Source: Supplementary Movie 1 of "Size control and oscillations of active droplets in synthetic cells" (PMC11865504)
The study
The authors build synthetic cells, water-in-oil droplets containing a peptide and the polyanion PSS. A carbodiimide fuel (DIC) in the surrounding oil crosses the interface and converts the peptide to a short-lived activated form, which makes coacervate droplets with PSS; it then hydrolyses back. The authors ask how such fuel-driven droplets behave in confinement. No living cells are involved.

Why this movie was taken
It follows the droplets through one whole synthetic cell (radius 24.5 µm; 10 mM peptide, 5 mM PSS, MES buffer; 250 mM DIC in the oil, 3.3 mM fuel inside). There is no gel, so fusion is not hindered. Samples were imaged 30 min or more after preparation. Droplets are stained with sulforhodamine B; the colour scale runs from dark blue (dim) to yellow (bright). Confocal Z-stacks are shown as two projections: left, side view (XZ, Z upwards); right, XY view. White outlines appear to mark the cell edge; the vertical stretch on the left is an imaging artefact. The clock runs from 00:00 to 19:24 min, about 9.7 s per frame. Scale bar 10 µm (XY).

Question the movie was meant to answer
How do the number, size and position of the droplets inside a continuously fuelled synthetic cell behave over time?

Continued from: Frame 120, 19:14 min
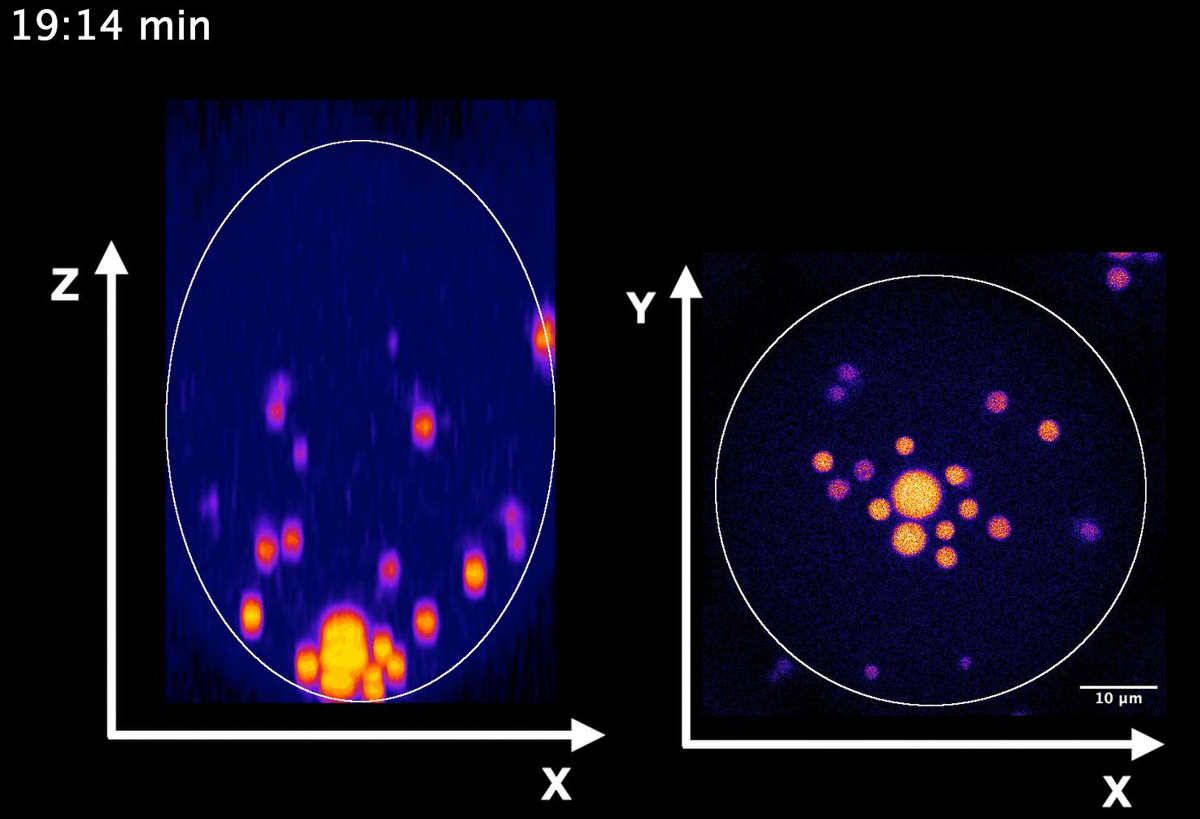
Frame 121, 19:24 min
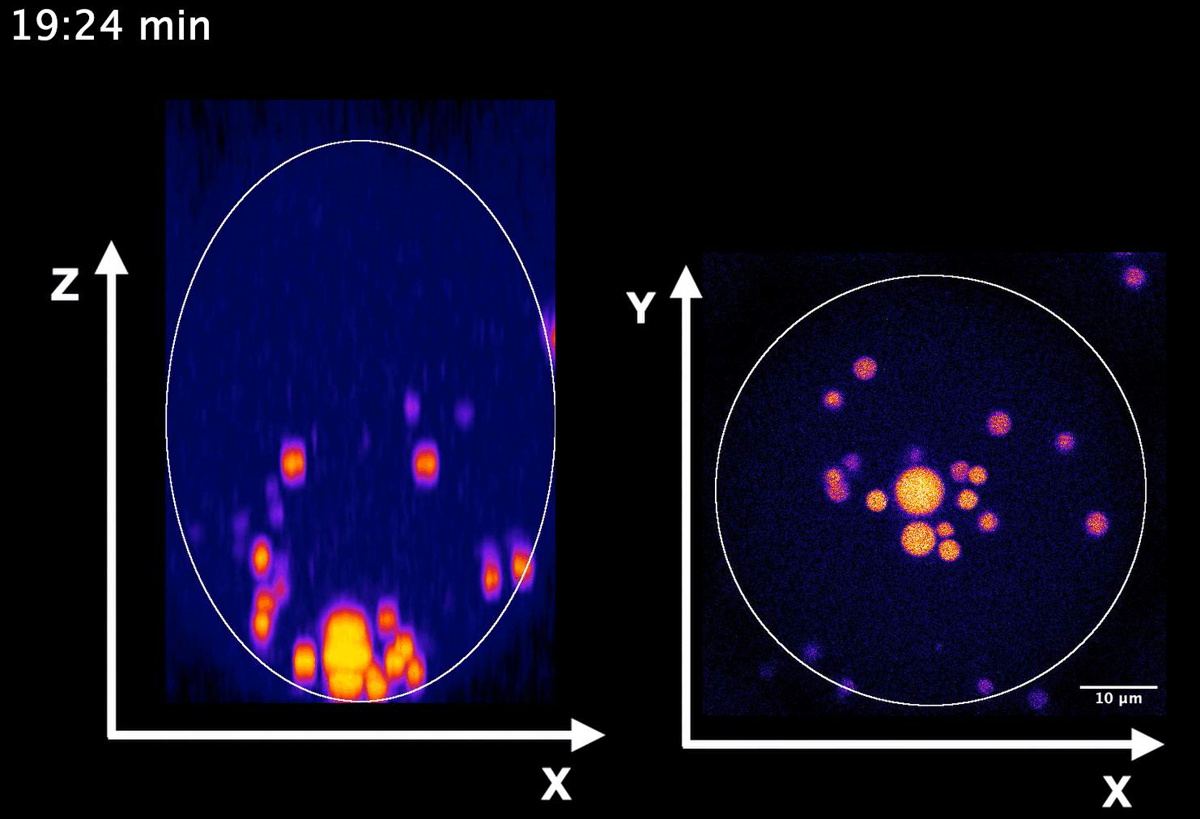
The synthetic cell ends the recording in the same turnover state in which it began: about 20 droplets, one dominant droplet near 6.2 µm at the bottom (about 6.5 µm at the start), and a settling cohort above. Passive coacervates free to fuse coarsen toward one large droplet [PMC10582082]; here, formation and deactivation probably offset fusion.

In these last 10 s, two bright cohort members sink roughly 3–5 µm to just below the midplane and the upper third stays empty, so no new nucleation is visible there. Near the lower wall, two droplets come into contact but remain distinct. A small bright neighbour of the largest droplet is gone, probably fused, though its volume is too small to widen the largest measurably. Another droplet shifts outward with little sinking, which favours internal flow alongside gravity.

A faint speck just inside the outline sinks about 6 µm while moving outward along the wall, and similar specks lie on and beyond the outline, so these may belong to a neighbouring cell.

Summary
The synthetic cell keeps its coacervates in a fuelled cycle. DIC entering from the oil activates peptide, which condenses with PSS; hydrolysis returns peptide to solution. The dense droplets settle and fuse, while new ones form above.

At 00:00, one droplet of about 6.5 µm already sits at the bottom among smaller neighbours, with dimmer droplets higher up. Fresh cohorts then appear in the upper half, starting at 01:27, 02:35, 04:12, 05:29, 06:37, 08:04, 09:12, 10:30, 11:57, 12:56, 13:54, 15:02, 16:09 and 17:56. Each sinks, often 7–13 µm in 20–40 s, clears the upper third and joins the pool. Droplets are about 1.6 µm wide near the top and 2.3 µm lower down, so they probably grow on the way by taking up activated peptide.

The largest droplet saws up and down: 6.5 µm at the start, 5.7 at 02:15, 7.1 at 02:25, 5.3 near 08:24, 6.9 at 08:43, 5.3 at 15:11 and 6.2 at 19:24. Steps up follow contact with a neighbour whose volume accounts for the gain, most clearly at 02:15–02:25, 08:34–08:43 and 17:37–17:56. Between mergers it shrinks without visible fission, probably through deactivation. The cell ends much as it began.

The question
The movie answers this clearly for one cell, but only partly for the mechanism. Number fluctuates between about 15 and 25 without a lasting trend. Size stays uneven: one dominant droplet swings between about 5.3 and 7.1 µm among mostly 2–4 µm neighbours. Position oscillates: cohorts form high up, sink and empty the upper cell, and the next follows after 76 ± 15 s on average, usually once the previous cohort has passed mid-height. The similar states at 00:00, 11:48 and 19:24 show a dynamic steady state rather than coarsening to a single droplet. Nucleation and deactivation are inferred, because the dye does not report peptide chemistry. There is no unfuelled control, and neighbouring cells and overlap make counts approximate. Sizes follow the scale bar, which makes the drawn outline about 28 rather than 24.5 µm in radius, so absolute sizes are uncertain by about 15%.

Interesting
1. Droplets appear in the upper cell in waves, 58–107 s apart. Settling may remove the local sink for activated peptide, letting it build up past the condensation threshold. In the companion cell with 0.9 mM fuel, single droplets appear high up only about every 3.4 min, sink in about a minute and join one dominant droplet, so fuel supply probably sets the waiting time. I am fairly sure of the oscillation, moderately sure of this cause. Test with many cells over a range of fuel levels, and with a gel that slows settling.

2. The dominant droplet loses volume between fusions, as at 14:13, while neighbours thrive. In a closely related DIC-fuelled peptide–PSS system, activation occurs mainly outside droplets and deactivation inside [PMC10582082], so loss scales with volume while supply must cross the surface. I am sure it shrinks, moderately sure why. Test by tracking isolated droplets of different sizes, by changing the fuel level, and with labelled peptide.

3. Droplets also move inward or outward, and dim ones can sink as fast as brighter ones (19:14). Internal flow, perhaps driven by sedimentation or interfacial gradients, may mix the cell. I have low to moderate confidence. Test with inert tracer beads, faster imaging, and unfuelled cells.

